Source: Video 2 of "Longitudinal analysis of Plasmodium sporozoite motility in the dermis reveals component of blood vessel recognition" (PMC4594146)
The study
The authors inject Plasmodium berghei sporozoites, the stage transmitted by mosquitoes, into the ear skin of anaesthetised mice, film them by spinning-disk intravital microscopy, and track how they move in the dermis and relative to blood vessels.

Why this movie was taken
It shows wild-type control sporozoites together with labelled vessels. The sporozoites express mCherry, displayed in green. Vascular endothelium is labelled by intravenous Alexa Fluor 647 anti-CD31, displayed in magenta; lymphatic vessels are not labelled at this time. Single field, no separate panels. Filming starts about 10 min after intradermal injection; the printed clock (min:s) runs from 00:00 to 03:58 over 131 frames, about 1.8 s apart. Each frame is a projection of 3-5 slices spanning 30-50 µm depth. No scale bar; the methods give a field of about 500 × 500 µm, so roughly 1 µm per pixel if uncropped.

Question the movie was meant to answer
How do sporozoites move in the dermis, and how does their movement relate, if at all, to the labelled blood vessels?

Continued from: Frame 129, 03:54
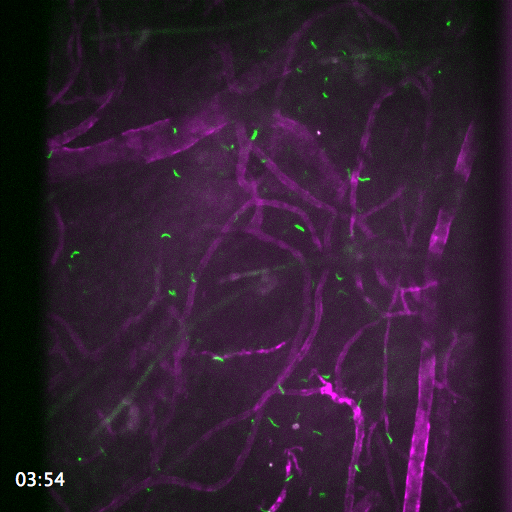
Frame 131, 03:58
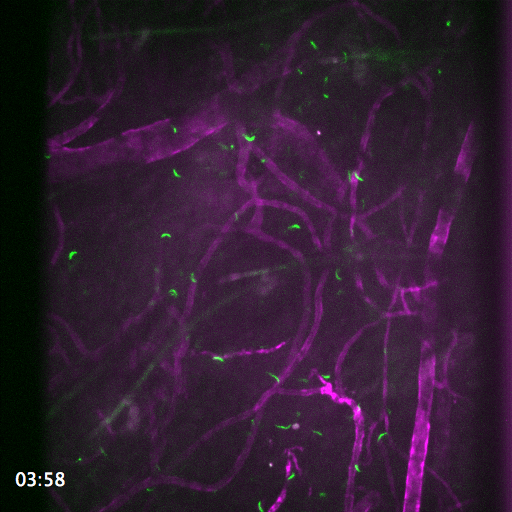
The sporozoites end the movie still gliding, and those touching endothelium again part ways within 4 s. At the branch beside the wide vessel, the bright parasite shifts onto the endothelium and bends from nearly straight to a tight crescent. The one that had reached its capillary crosswise now slides on to overlap it. Conversely, the parasite across the looped capillaries' lower junction glides about 13 µm into the interstitium, over 3 µm/s. Two others turn sharply at vessels: one swings off a thin vessel, and one at the lower end of the bright vessel curls into a C, then stands upright beside it.

The parasites on the short bright vessel and in open interstitium stay parked, probably held by firm adhesions.

Overall, gliding is vigorous and tortuous, and encounters with vessels are usually reversible, with no demonstrable entry. Bending at vessels could reflect recognition or perivascular matrix, but it also occurs far from them; whether vessels truly slow or curve these paths needs comparison across many tracks in three dimensions.

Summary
Sporozoites deposited in the dermis must reach a blood vessel to infect the liver. In other work, an actin-myosin motor drives them by pulling surface adhesins rearward, adhesions must be released for smooth advance (PMC3406075), and their curved bodies bias the path. Here, dispersed mCherry-expressing parasites glide independently from the start, while parked neighbours and hairs hold still. Runs commonly reach 1-3 µm/s (assuming an uncropped field); including stalls, tracked movers have a median near 0.7 µm/s. They alternate runs with stalls, sharp bends and pivots, probably as adhesions hold and release (00:18-00:42). Several close loops about 8-15 µm across; one goes twice round the same loop between 01:04 and about 02:25, and another circles beside a capillary (03:09-03:32).

CD31-labelled vessels are approached, followed, crossed in projection and left. One parasite pivots at the wide vessel for some 45 s before sliding off after 01:04; it dims, very probably loops outside the vessel and returns by 01:35. Another sits where the looped capillaries converge from about 00:38 to 03:03, creeps, then leaves by 03:54. Others stay parked through 03:58, at vessels and in open interstitium. None is visibly carried off by blood.

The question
The movie clearly answers how sporozoites move: by active, tortuous gliding in bouts, with differing headings and speeds (00:00-00:53). It only partly answers how this relates to vessels. Parasites travel alongside a capillary (02:39-03:09), pivot at the wide vessel (00:18-01:04), and cross or leave endothelium (00:53-01:02, 03:54), so encounters are varied and often reversible. Bending and arrest also occur away from labelled vessels. Elsewhere, movement near vessels is reported as more constrained and circular (PMC8033530) or slower (PMC10205706). In this one field, automatic tracks show no clear difference: the mean is 0.92 µm/s within 2 µm of labelled endothelium and 1.00 µm/s beyond 10 µm, a gap no larger than shifted vessel maps give. Testing a vessel effect needs many more tracks in three dimensions. The vessel image is a single still and the 30-50 µm projection cannot separate contact from overlap; lymphatics are unlabelled. Entry is neither shown nor excluded. A companion movie marks it by sudden acceleration along a vessel, and only about 3% of parasites leave by blood in four-minute recordings (PMC8033530), so none to a few would be expected here.

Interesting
1. Some sporozoites stay in place while neighbours roam. Parasites at the left loop capillary and the lower bright vessel, and one in open interstitium, occupy the same sites at 00:00 and 03:58 without changing shape. Arrest is certain; its cause is not. They could be firmly adhered, trapped or dying. Longer imaging with a viability dye and adhesin mutants would separate these.

2. Two parasites glide in and then park at endothelium for over two minutes, at the bright node from about 01:17 and on the short bright vessel from about 01:33. These were motile, so stable binding to particular vessel sites is possible. I have low confidence: another motile parasite parks in open interstitium from about 02:30, and the view is projected. Test this with three-dimensional distances against randomised positions, and with CD31 or adhesin blockade.

3. Bodies hook, straighten, then run (00:31-00:42, 01:20), suggesting that elastic bending is released when an adhesion lets go. I am fairly confident of the sequence, but foreshortening can mimic bending, and the mechanism is a guess. Fast volumetric imaging with collagen second-harmonic signal, plus TRAP mutants, would test adhesion against matrix obstruction.

